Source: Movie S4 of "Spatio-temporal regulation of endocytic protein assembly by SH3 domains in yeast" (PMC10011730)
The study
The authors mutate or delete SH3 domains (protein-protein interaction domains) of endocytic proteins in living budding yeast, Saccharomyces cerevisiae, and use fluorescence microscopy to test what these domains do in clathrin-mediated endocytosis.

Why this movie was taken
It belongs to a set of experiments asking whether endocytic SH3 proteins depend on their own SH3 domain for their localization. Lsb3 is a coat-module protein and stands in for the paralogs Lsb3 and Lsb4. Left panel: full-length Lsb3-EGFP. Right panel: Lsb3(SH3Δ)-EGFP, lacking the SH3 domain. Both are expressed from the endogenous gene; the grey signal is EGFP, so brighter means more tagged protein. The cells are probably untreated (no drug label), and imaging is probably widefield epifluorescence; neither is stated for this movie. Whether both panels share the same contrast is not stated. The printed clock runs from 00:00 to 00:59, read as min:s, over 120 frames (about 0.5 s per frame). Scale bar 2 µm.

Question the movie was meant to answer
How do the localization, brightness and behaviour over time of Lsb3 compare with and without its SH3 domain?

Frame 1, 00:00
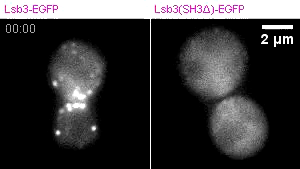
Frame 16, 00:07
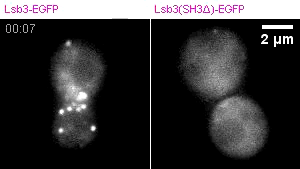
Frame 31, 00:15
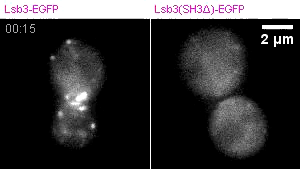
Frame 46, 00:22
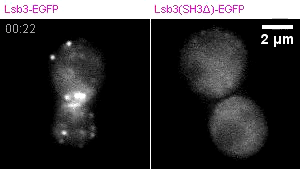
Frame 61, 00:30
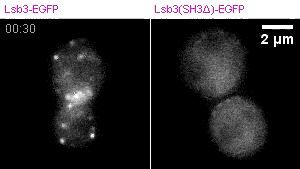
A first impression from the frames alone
An Lsb3-bearing spot travels along the mother's cortex for over 2.5 µm and then parks. Seen: one spot advances along the margin in every sampled frame from 00:00 to about 00:05, covering roughly 2.6–2.9 µm, then stays at the far pole. It seems to slow as it goes, covering more ground in the first 1.5 s than in the next. Known: cortical patches normally stay put and then move a few tenths of a µm inward, and coat proteins usually leave at scission, while actin cables carry yeast vesicles. Inference: a vesicle or endosome kept Lsb3, or Lsb3 rejoined it, and it moved on a cable or its own actin. Long travel with a coat-module protein still attached is not explained by the background.

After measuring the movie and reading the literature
A moving endocytosis spot crosses the mother cell
In one yeast cell, a single spot of the endocytic protein Lsb3 slid almost 3 µm under the mother cell's surface, away from the bud and at about the speed at which actin cables are reported to grow, and stopped beside a separate fixed spot that had already begun to appear.

What is missing comes first: this is one run in one cell, with no label for membrane or actin cable, no drug test of the movement and no depth information. No other movie of the paper images Lsb3, so it cannot be checked for repetition.

Endocytic patches in yeast normally stay in place on the membrane, then move a short way inward. Here one Lsb3 spot ran along the mother's margin. The movement is real. It can be fitted in every frame from 1 to 12, over 2.87 µm of path in 5.5 s, 0.52 µm/s. It was the only one of 40 tracks in that panel to exceed 1 µm net in 3 s. Other patches and the cell outline stayed put. A row of patches lighting in turn is ruled out well: each position empties within a frame or two, and the kymograph is one line. The spot slows unevenly, and its signal dips by up to half along the way, so Lsb3 is kept but not constant.

The first reader's 'parks' joins two objects. A dim spot stands at the far pole in frames 8-10, before arrival, brighter than anywhere else tested on the margin; earlier it is not distinct. Two spots fit better than one until frame 15. They merge, the signal falls by more than half, and a spot at the resident's place then grows for about 10 s and moves inward like an ordinary patch. Whether the runner delivers anything is untested, and the meeting could be chance.

The mechanism is inferred. Papers report vesicles carried by actin cables at the cables' own speed and direction, and cables growing from the neck toward the mother's back at 0.3 to about 1 µm/s. The run fits this, so a cable-borne vesicle or endosome is the best reading (about 70%). A carrier driven by its own actin comet remains open.

The source paper does not report it: the text says dynamics are similar with and without the SH3 domain, and Figure 5A shows stills. The nearest known result is transport of Pan1-labelled vesicles on cables, about 0.4 µm in wild type and over 3 µm in a phosphorylation mutant. What is left as new is a single long run with Lsb3 as the label and no such mutation: a modest new case of known transport. Two-colour imaging in the same strain, which carries Abp1-mCherry, would be the first test, followed by a cable marker and brief latrunculin.

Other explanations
1) Separate stationary patches firing in sequence, about 2%: against it, positions empty at once and the kymograph is continuous. 
2) Drift or rotation, <1%: still patches and outline do not move. 
3) Early endosome on a cable that acquired Lsb3, about 20% (within the 70%): mean published speed is lower, spread wide. 
4) Carrier pushed by its own Arp2/3 actin comet, about 18%: fits directed, uneven motion; needs Abp1, which is in the strain but not shown. 
5) Patch sliding in the plasma membrane before scission, about 6%: other patches here hardly move, but widefield cannot prove the spot is detached. 
6) Free diffusion, about 3%: net/path 0.92 over frames 1-12.

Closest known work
Nearest: PMC4775215 (opened). Same: vesicles with the coat protein Pan1 travel on actin cables; Differs: wild-type distance about 0.4 µm (42 vesicles), >3 µm in pan1-18TA, no Lsb3 seen in the returned passages (truncated). Left as new: one long Lsb3 run in an Lsb3-tagged cell with no Pan1 mutation. 
PMC8628263 (opened): same: vesicles move passively with cables, Pan1 and epsins as tethers; no Lsb3 in the returned passages. 
PMC4552428 (opened): the paralog Ysc84 binds actin and affects other markers' inward movement; no long travel of Ysc84 itself in the returned passages. 
PMC4480850 (opened): cable rates. 
PMC10011730 (opened): source paper. Huckaba 2004 and Toshima 2006 known only as cited; not opened.

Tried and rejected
Drift, duplicate frames and sequential firing rejected. 'Same spot parks' rejected. A claim of no signal loss during the run was withdrawn: flux dips to 0.44-0.74 in most frames. Chance test for stopping at the resident: uninformative in frames 8-10 because masking the runner also masked the resident; later windows give 0-20%. SH3Δ comparison discarded as noise. A check distances recomputed. Ten searches found no report of Lsb3 doing this; weak evidence of absence.

